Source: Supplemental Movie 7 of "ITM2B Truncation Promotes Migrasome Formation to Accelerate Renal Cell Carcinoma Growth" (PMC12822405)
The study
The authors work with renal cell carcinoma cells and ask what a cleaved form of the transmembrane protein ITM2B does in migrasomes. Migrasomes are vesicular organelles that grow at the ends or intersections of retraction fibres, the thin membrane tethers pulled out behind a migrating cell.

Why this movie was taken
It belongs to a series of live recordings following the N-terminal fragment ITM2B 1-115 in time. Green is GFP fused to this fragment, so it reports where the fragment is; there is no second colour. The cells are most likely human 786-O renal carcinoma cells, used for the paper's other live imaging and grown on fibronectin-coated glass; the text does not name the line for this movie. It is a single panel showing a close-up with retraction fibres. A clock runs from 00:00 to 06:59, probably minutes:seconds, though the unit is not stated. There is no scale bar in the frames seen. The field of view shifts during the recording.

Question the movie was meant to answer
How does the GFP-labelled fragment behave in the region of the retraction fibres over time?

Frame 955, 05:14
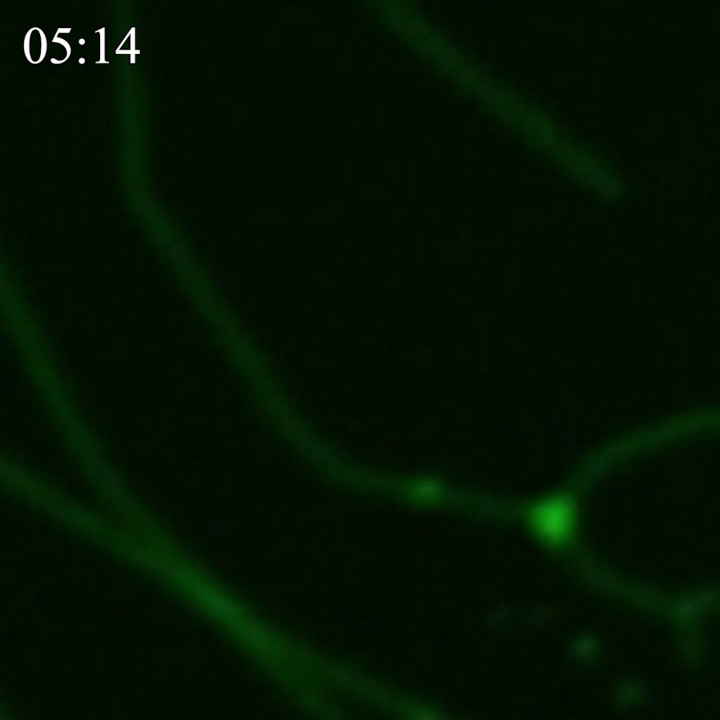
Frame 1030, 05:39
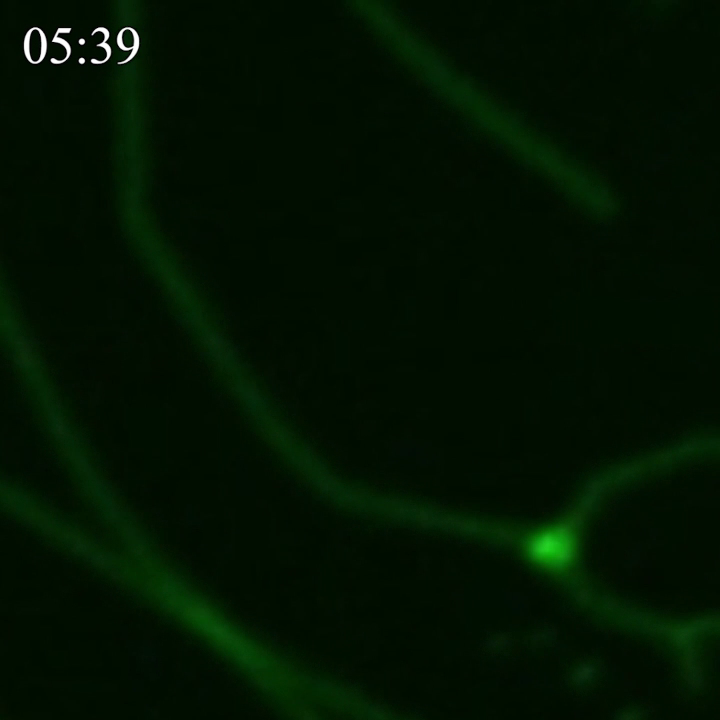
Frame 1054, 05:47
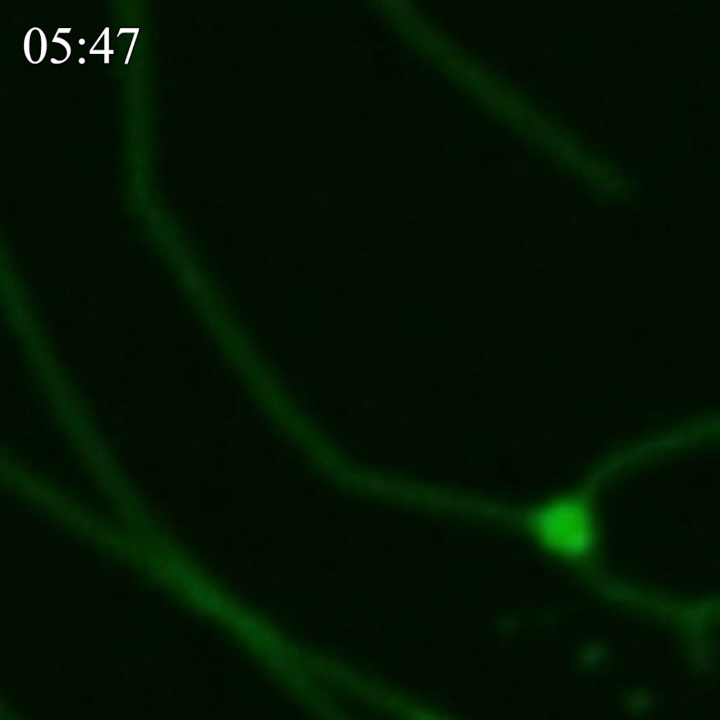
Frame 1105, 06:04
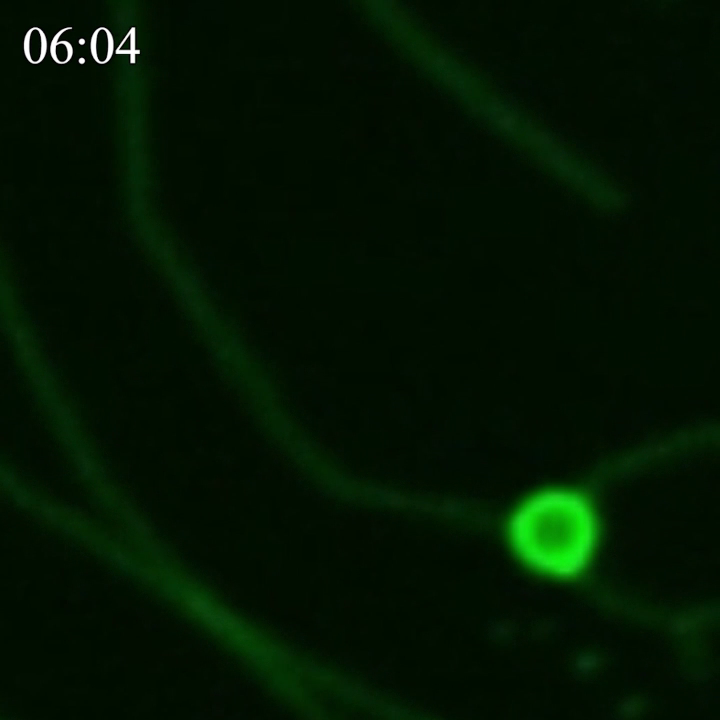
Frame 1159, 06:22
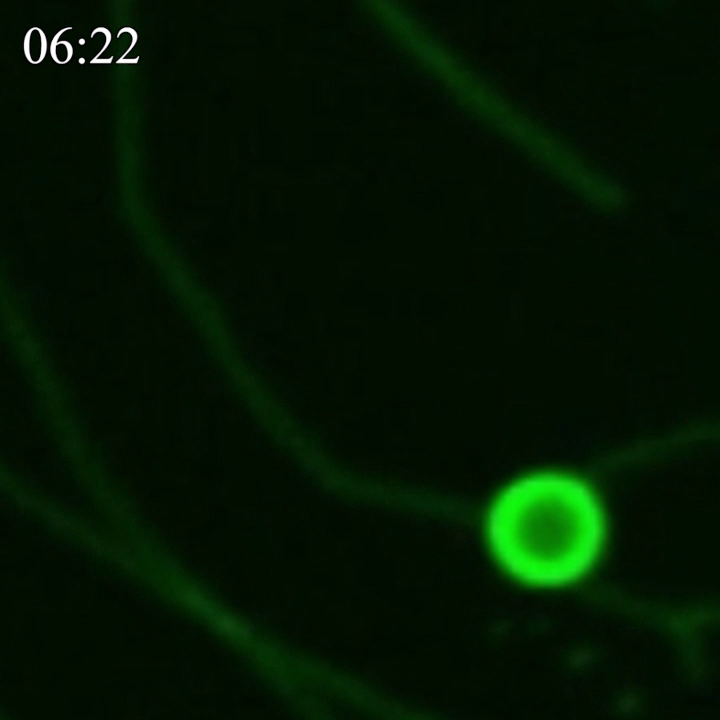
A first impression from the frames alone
Large swellings begin after a long quiet period and then occur at one network site after another. Frames: for over four and a half clock minutes only small puncta lie on the fibres. A large bright body then appears at the far end of the long fibre (04:41-04:51), followed by swellings at the fork (05:14 onward), on the joined pair (06:26) and farther along that pair (06:54). Inference: the network seems to switch into a swelling-prone state, perhaps through rising tension, an osmotic change, accumulated light damage, or a disturbance spreading from outside the field. The order is suggestive of spread, but there are too few sites to show it. The far-end body suggests the first change may have begun outside this view. This matters because light-induced swelling could imitate fragment-driven migrasome formation.

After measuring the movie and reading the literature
Late swellings look like ordinary migrasomes
Membrane swellings do appear one after another late in this close-up, but a wider movie of the same place and run shows two large swellings already present during the first quiet hours, so the surrounding network was not waiting for a switch before it could swell.

Retraction fibres are thin tethers left behind migrating cells; migrasomes grow on them, mostly at junctions. The first reader saw a long calm, then swellings at one site after another, and suggested that the network had switched into a swelling-prone state, perhaps through light damage. No test of cause can be run here: light dose was not found and no osmotic or GFP-only control exists among the movies.

Within this close-up the sequence is largely real. Nothing large appears before clock 04:40; the fork then swells, the joined pair follows at 06:26, and a third spot brightens from 06:55. Two details were misread. The far-end 'swelling' is a mobile body that slides in and out of view twice and leaves nothing. The fork is not swollen continuously from 05:14: a body sits there for two images and goes, a punctum docks at 05:22, the junction grows until 05:42, shrinks almost to its starting level by 05:53, then grows steadily. The clock reads hours and minutes. The empty last frame is a repeat of the first image, not a collapse.

The network-wide switch is contradicted by the paper's own Movie 8, a wider view of the same place (r 0.946; at most 0.62 in three other movies). Matching fine image pattern places 121 of 121 of its images at 00:48 to about 02:48 on this movie's clock; two separate half-regions gave 120 and 121. In all 121 images two large swellings are already present nearby, growing slowly, while the crop has none in 0 of 121 images checked by the same detector, which does find both late swellings. The first quiet hours thus belong to the window chosen.

Limits matter. Movie 8 does not show when those two swellings began and says nothing about 02:48-04:40. The clustering of events late in the crop is real and could reflect a local rise in delivered material. Movie 6 also waits about seven hours before its single swelling, which fits a light-dose idea no worse than chance; Movies 3 and 9 swell early and in staggered fashion.

The simplest account is ordinary, unsynchronised migrasome formation. That delivery sets the timing is inferred from one fork. The fork event is in Figure S4A. Moving puncta, coalescence, and swellings that shrink back are described in PMC9950420, and junction preference in PMC11900186. What is left is one junction that swelled, shrank and regrew.

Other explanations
1. Local late rise in delivered material or tension, limited to these fibres (about 15%). For: clustering of events; a mobile body and puncta arrive before fork growth. Against: nothing direct; cannot be separated with one crop.
2. Light damage as trigger (about 5%). For: onset after hours of repeated imaging; Movie 6 swells only after about 7 h. Against: two large swellings at least 2.5 h earlier under the same illumination in the same run; little bleaching; early swelling in Movies 3 and 9. Light dose unknown, so untested.
3. Osmotic or global tension jump (about 3%). Against: hypotonic bulges arise in tens of seconds and vanish in 3-5 min (PMC11900186); here the sites start about 30 min apart and do not vanish together.
4. Spread from the far end (about 2%). Against: first event is a mobile body leaving no swelling; fork and pair have no visible link; too few sites to test order.
5. Artefact of focus, gain or splice (under 1%, last frame apart). Against: fibres and debris stay visible while bodies grow; only the last frame is spurious.

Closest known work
PMC9950420 (opened), the nearest: puncta move along fibres, coalesce and swell; some swellings grow and shrink back, others mature. Differs: TSPAN4-GFP and FM4-64 in NRK cells. Left as new: only regrowth at the same junction after shrinking, 1 site.
PMC11900186 (opened): bulges prefer three-way junctions under raised tension. Differs: induced, gone in minutes.
PMC11291916 (opened): carriers travel along fibres into migrasomes. Differs: Myosin-5a/Rab8 secretory cargo.
PMC12822405 (source, opened): the same fork event.
PMC10397319 (abstract only): recruitment to sites before swelling.
One search for light-induced migrasomes found nothing relevant.

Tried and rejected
Whole-crop template matching of Movies 7 and 8 failed (best r 0.52, wrong pose); a smaller template worked. Field-jitter matching gave no usable lag (best r 0.27, at 51 min); residual-pattern matching did. Clock labels do not fully agree: Movie 8's clock reads 109 for 121 images, and Fig. S4B's 163-181 min does not fit Movie 7's clock; I relied on the images. First registration script gave no output. Automatic onset detection in other movies was contaminated by the cell body and missed the one late migrasome in Movie 6, so onset statements rest on frame sheets. Light dose, osmolarity and GFP-only control: not testable.

